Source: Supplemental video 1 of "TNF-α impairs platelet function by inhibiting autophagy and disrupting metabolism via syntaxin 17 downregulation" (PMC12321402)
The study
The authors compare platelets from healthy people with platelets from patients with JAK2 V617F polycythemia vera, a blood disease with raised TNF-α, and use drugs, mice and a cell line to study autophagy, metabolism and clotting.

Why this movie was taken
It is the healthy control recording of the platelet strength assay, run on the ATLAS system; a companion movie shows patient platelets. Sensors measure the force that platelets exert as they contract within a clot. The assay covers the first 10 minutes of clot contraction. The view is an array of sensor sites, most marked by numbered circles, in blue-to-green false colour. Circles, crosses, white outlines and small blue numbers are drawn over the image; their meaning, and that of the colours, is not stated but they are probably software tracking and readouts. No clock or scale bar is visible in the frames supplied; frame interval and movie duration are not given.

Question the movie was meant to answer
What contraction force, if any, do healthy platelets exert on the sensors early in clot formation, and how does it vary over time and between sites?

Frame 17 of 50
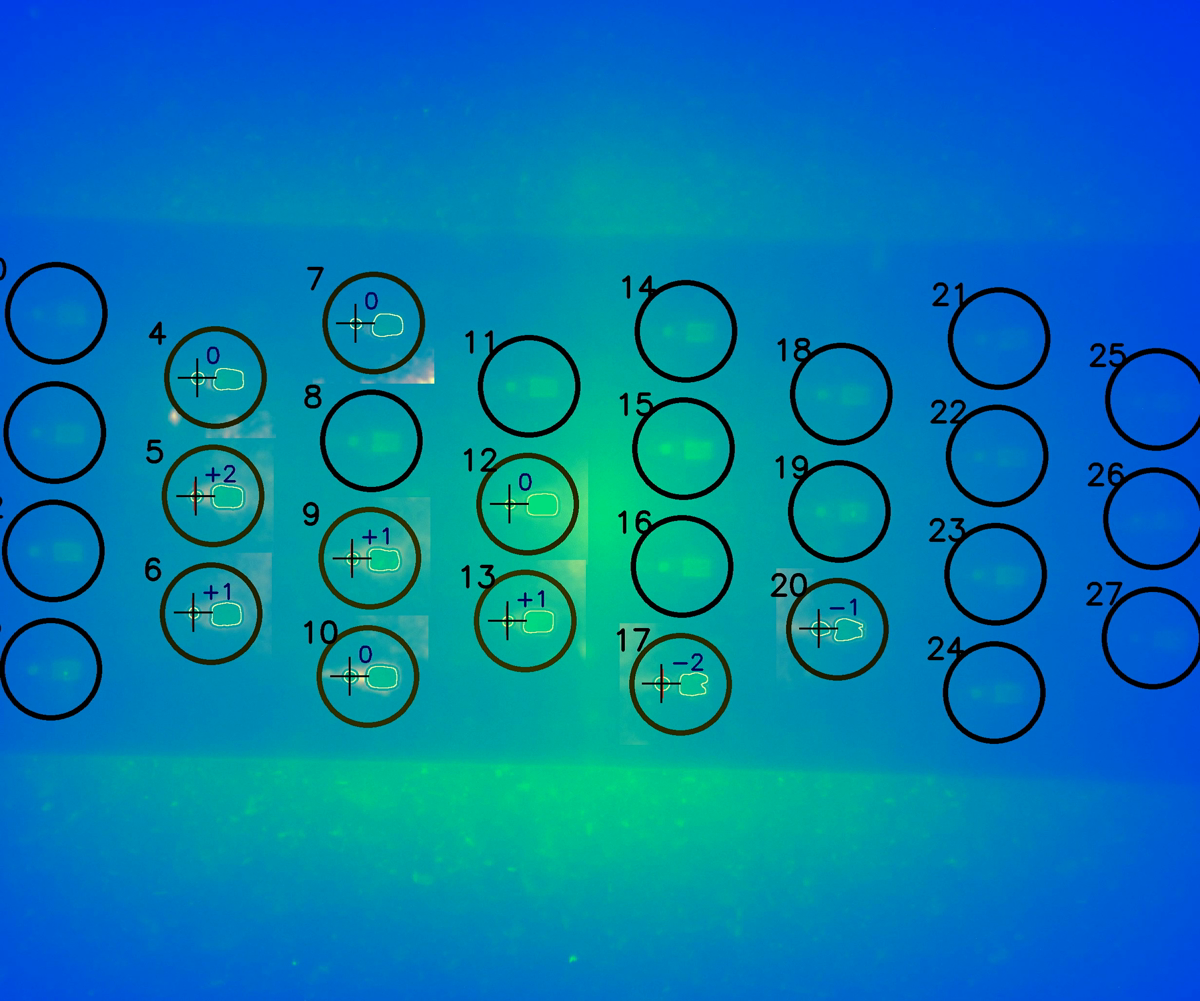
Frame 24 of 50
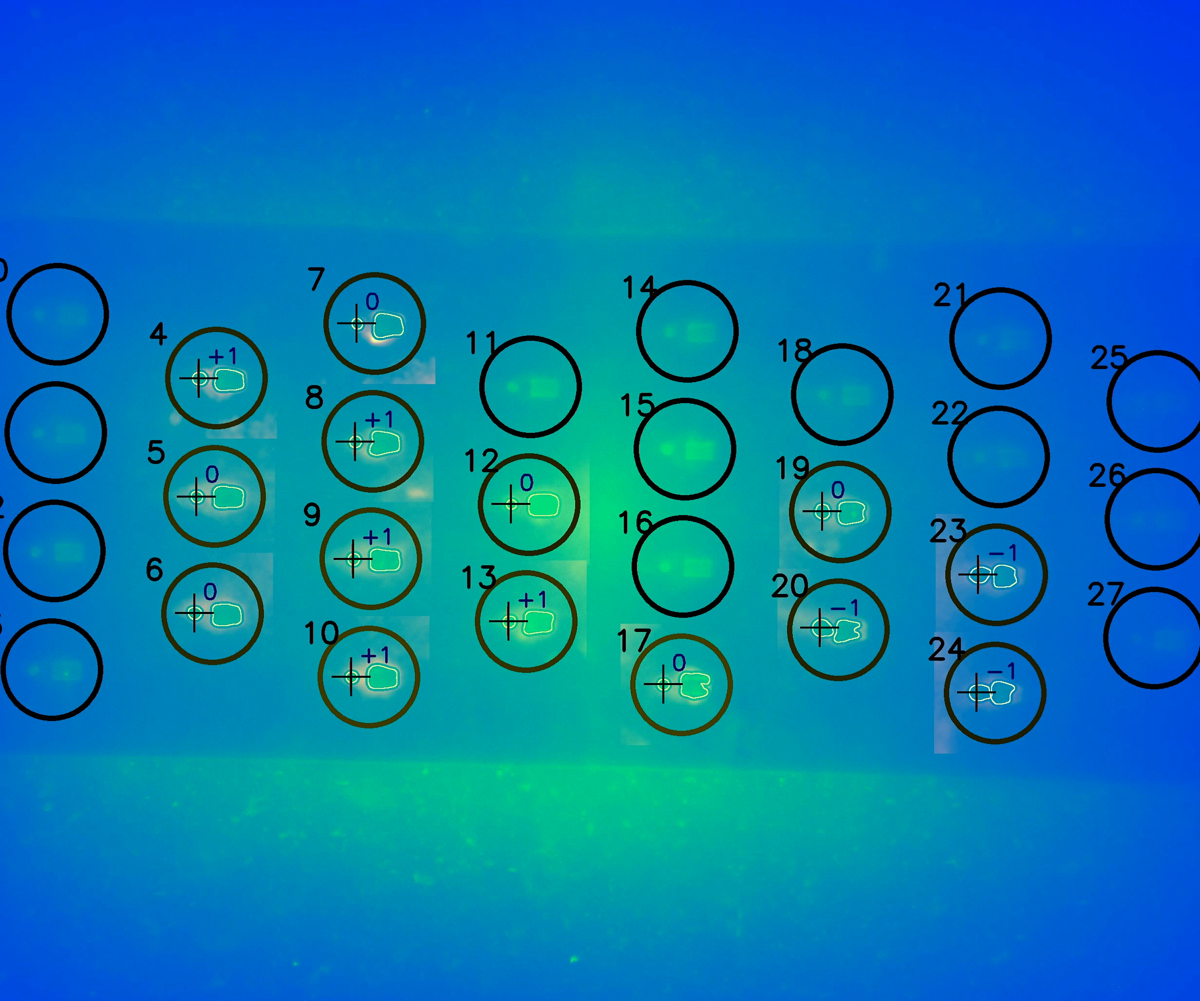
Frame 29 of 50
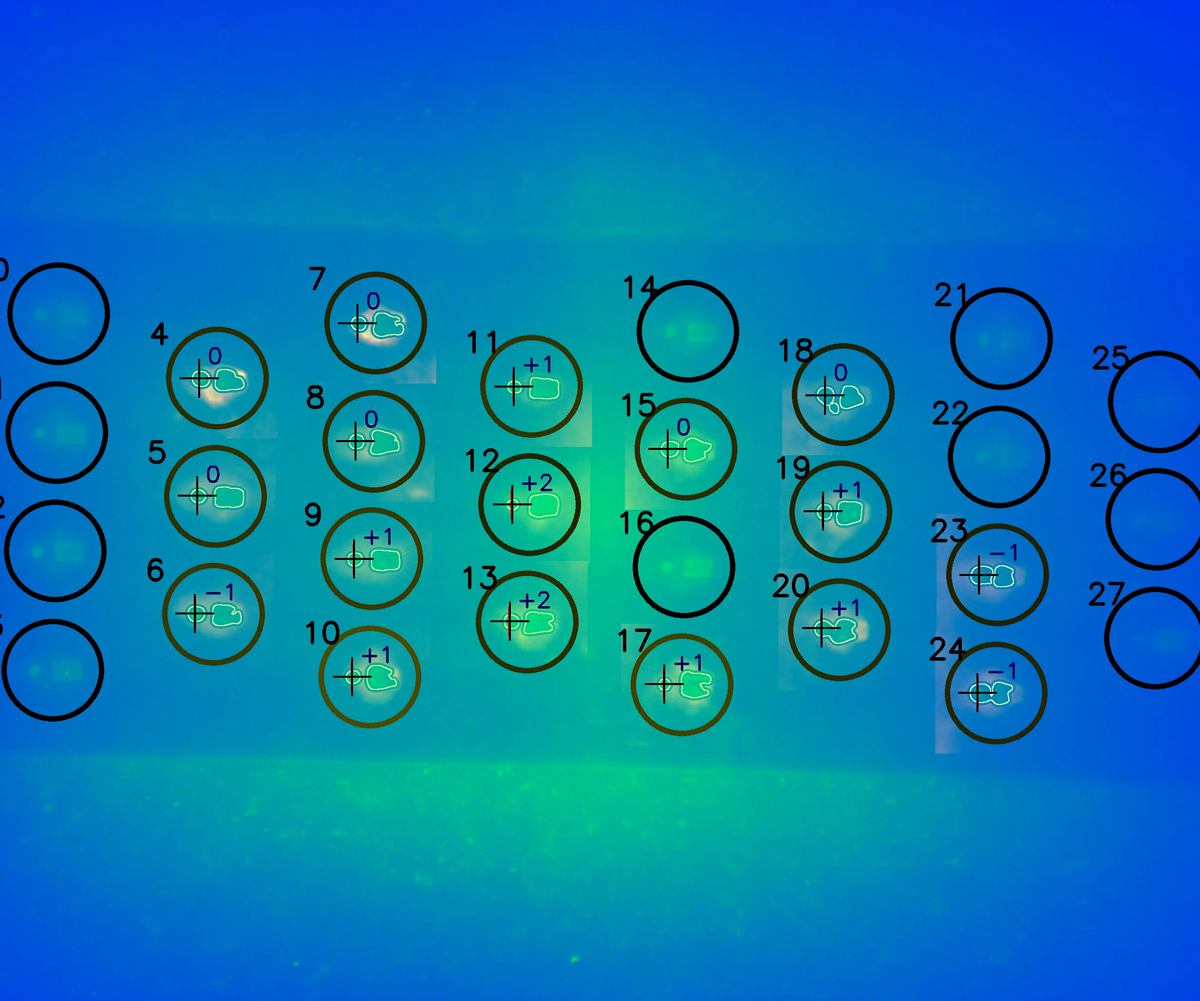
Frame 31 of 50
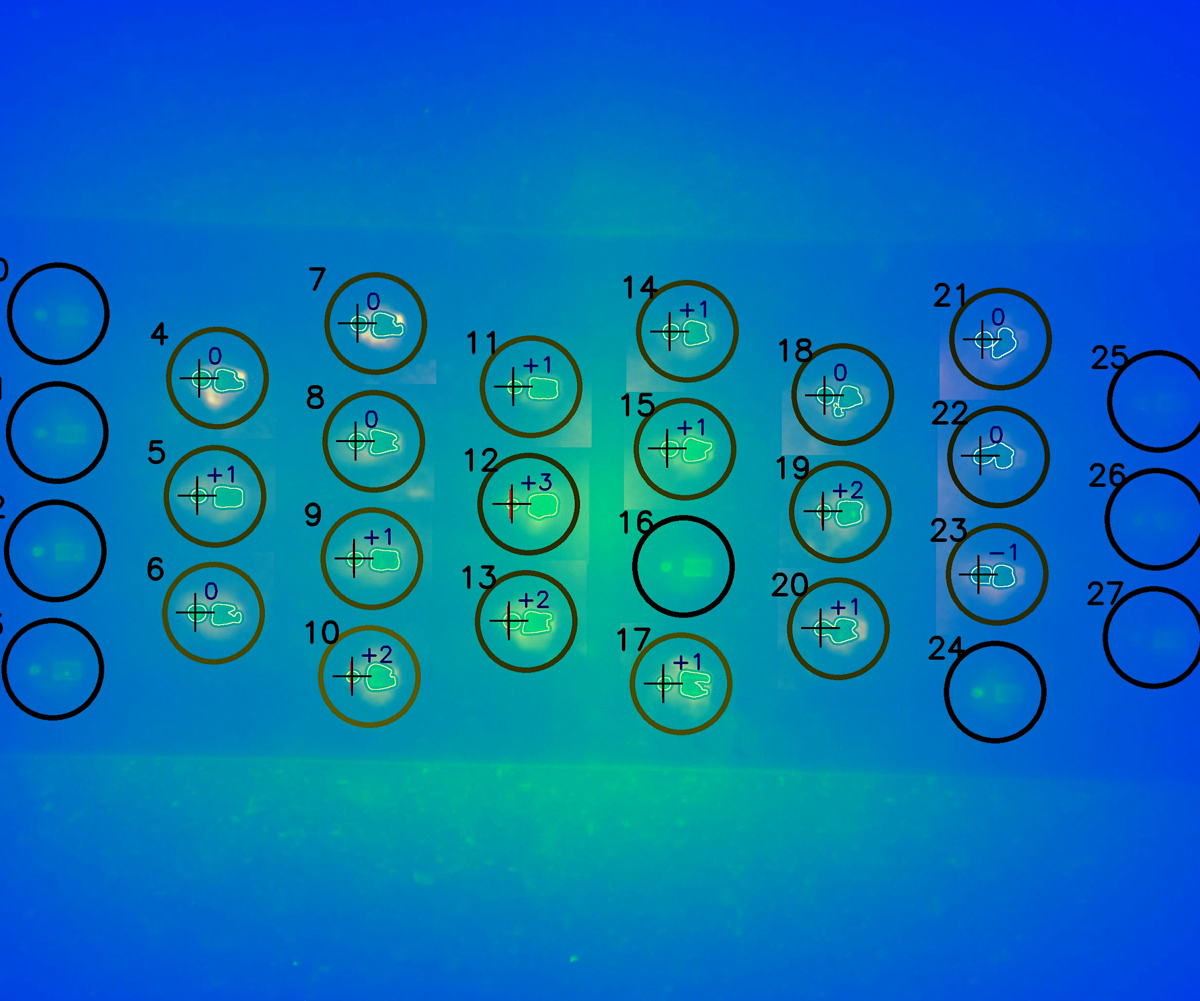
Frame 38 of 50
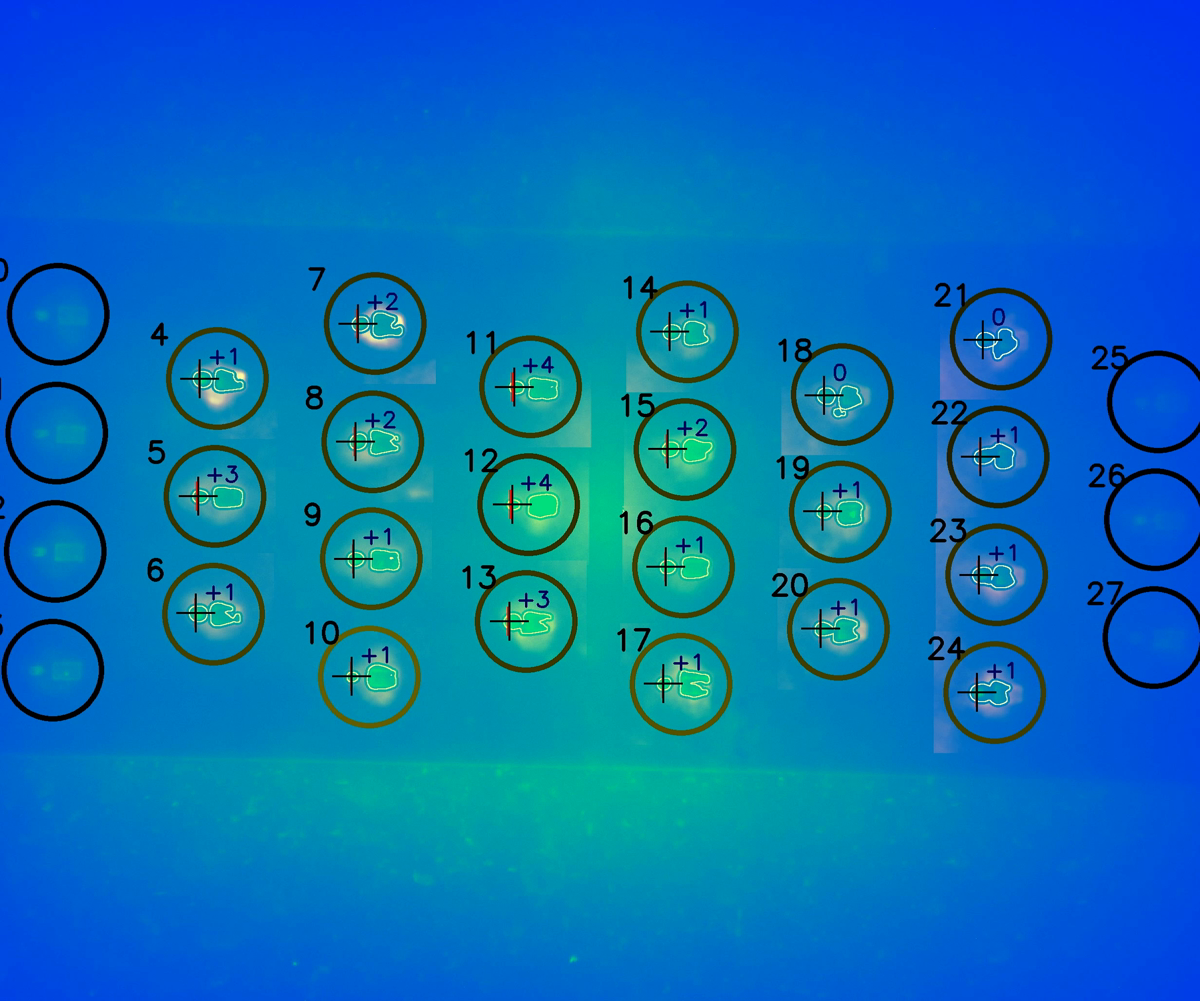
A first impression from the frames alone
The early zero error changes sign across the illumination centre, so final readings misrank how hard individual clots pulled. Seen: in frames 16-24, before any clear pull, sites 4-13 read almost entirely 0 to +2 (only site 7 briefly shows -1). Sites 17, 19, 20, 23 and 24, on the other side of the brightest strip, read almost entirely 0 to -3. Flow drag should push every post the same way, so it does not explain opposite signs. Inference: both biases point toward the bright centre, which fits post detection being skewed by the light gradient, although lens distortion or position-dependent post geometry is possible. Measuring each site against its own early level changes the biology: site 17 goes from -2 to +1, site 23 from about -2 to +2 and site 19 from -1 to +3, gains of about 3-4. Sites 8-10, which started at 0 to +1, gain only about 1-3. Site 17, listed in the summary among the weakest, may have an ordinary clot. Sites 12 and 13 still look strong.

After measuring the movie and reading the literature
Force readings start skewed by sensor position
In one healthy and one patient recording, platelet-force sensors left of the brightest strip start slightly positive and those right of it slightly negative, probably a tracking error, which makes single sensors hard to rank but almost cancels in the average.

The experiment that would settle the cause, moving the chip under the lamp or flattening the light, cannot be run on these two movies. What follows separates what is seen from what is inferred.

Platelet clots form on block-and-post sensors, and a contracting clot bends the post toward its block. The black cross moves with the printed number while the red line stays near a fixed point, so I read each number as post position minus rest.

Seen: the first reader's pattern is there. In healthy frames 11-24, 8 of 9 left sites average above zero and 5 of 5 right sites below. In the patient movie it is 9 of 10 and 10 of 10. Means are about +0.65 and -0.9 in both, and individual sites agree (r=0.86, 14 sites). Whether the change is a step at the brightest strip or a gradual slope is undecided. Before the frame-11 brightness jump, which probably marks blood entry, only four sites are labelled: three patient sites carry the expected sign, and the one healthy site reads zero.

Are the posts displaced? Fits to early unannotated frames, with background removed, show no offset of the printed sign, though an injected shift of that size was recovered. In the healthy movie the software's cross lies well left of the fitted post on the right-hand side only. Real displacement is therefore unlikely, but the fits precede most labels, and later fits were too noisy.

Inferred: the light gradient skews post finding. Offsets follow the local gradient across the array (r=0.84 and 0.90), but simple side does as well, and within a side the link holds in one of four groups. Two of four uncorrected post finders give the right sign, at about half the size at most. Fixed optics or a software template remain possible. Flow drag is calculated as tiny in the method paper.

For individual clots, the healthy left looks stronger at the end (3.08 against 2.03, p=0.038). With any of three baselines that difference is lost; right then averages higher, but not significantly (p=0.20, 0.31, 0.69). So the left-strong pattern is untrustworthy, and a reversal is not shown. Site 17 becomes lower-middle; sites 11 and 12 stay strong. The right offset also shrinks late in the patient movie, so exact ranks are soft.

The paper plots only group values for this assay. The bias nearly cancels over the array (early means +0.08 and -0.10), so its group comparison is not threatened. The passages read there and in the method paper mention no per-sensor zeroing. This is an instrument artefact, not platelet biology.

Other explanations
1. Flow drag. One-way flow should not give opposite signs. PMC6416331 calculates under 0.1 um at the highest shear; one unit is about 0.5 um if this card has its 25 um blocks (inferred). Against: the before-jump record is only 4 sites, so a change at flow onset is not fully excluded. About 0.05.

2. Fixed optics (distortion, parallax, tilt). Raw distances do show a shallow U, longest at the edges, so some distortion is likely; radial distortion should be even about the axis and gives no sign change. Parallax could, and the patient offsets fit a straight line in x as well as a step. But background-corrected raw posts lack the offset. About 0.17.

3. Rest-position or template error in the software. The red line is near constant and lacks the pattern, but its per-side average is noisy. About 0.12.

4. Site-specific post moulding. A shared mould could explain residual r=0.59; raw fits do not show a left-right part. About 0.1.

5. Real early contraction on the left with posts moved away on the right. 3 of 3 patient sites have the sign before the jump and raw fits disagree. About 0.06.

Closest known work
Nearest, opened: PMC6416331 (keyword passages), the cited method paper. Same: block-and-post sensor, post deflection found by custom MATLAB code, many aggregates in one field averaged, drag under 0.1 um. Different: the passages read report no position-dependent zero or per-sensor baseline; its supplement was not read. What is left as new is only the offset pattern in these two recordings.

Opened: PMC8811026, review describing the device; passages read do not mention an offset.

Not opened: PMC4658163 (abstract), depth-dependent lateral shift in super-resolution imaging, a different systematic localization error. That background gradients bias centroids is established general knowledge; my one search returned no paper stating it for this sensor.

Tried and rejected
- Claim that corrected readings reverse the left-right order: dropped. All three corrections point that way but none is significant.
- Claim of a sharp step at the bright strip: dropped; a line fits the patient movie as well.
- Gradient strength within each side: predicts offset in only 1 of 4 groups. Gradient divided by post brightness: within-side rho -0.22, 0.80 (p=0.10), -0.16, 0.76 (p=0.03).
- Fits after the brightness jump: healthy shifts toward the block on both sides, widely scattered as contrast fell. Patient right sites +0.1 to +2 px toward the block (site 22, a failed fit, excluded), opposite to their negative labels; left only 2 sites. Not used as proof.
- Block-centre and edge distances: no step of the printed sign; a shallow U.
- Raw centroid and mean-threshold finders: do not reproduce the bias.
- Ring detection failed in later patient frames; frame-1 positions plus drift used.
- Label OCR misread some signs; corrected by eye.
- Red-line average is noisy; site 10's value is a detection error.

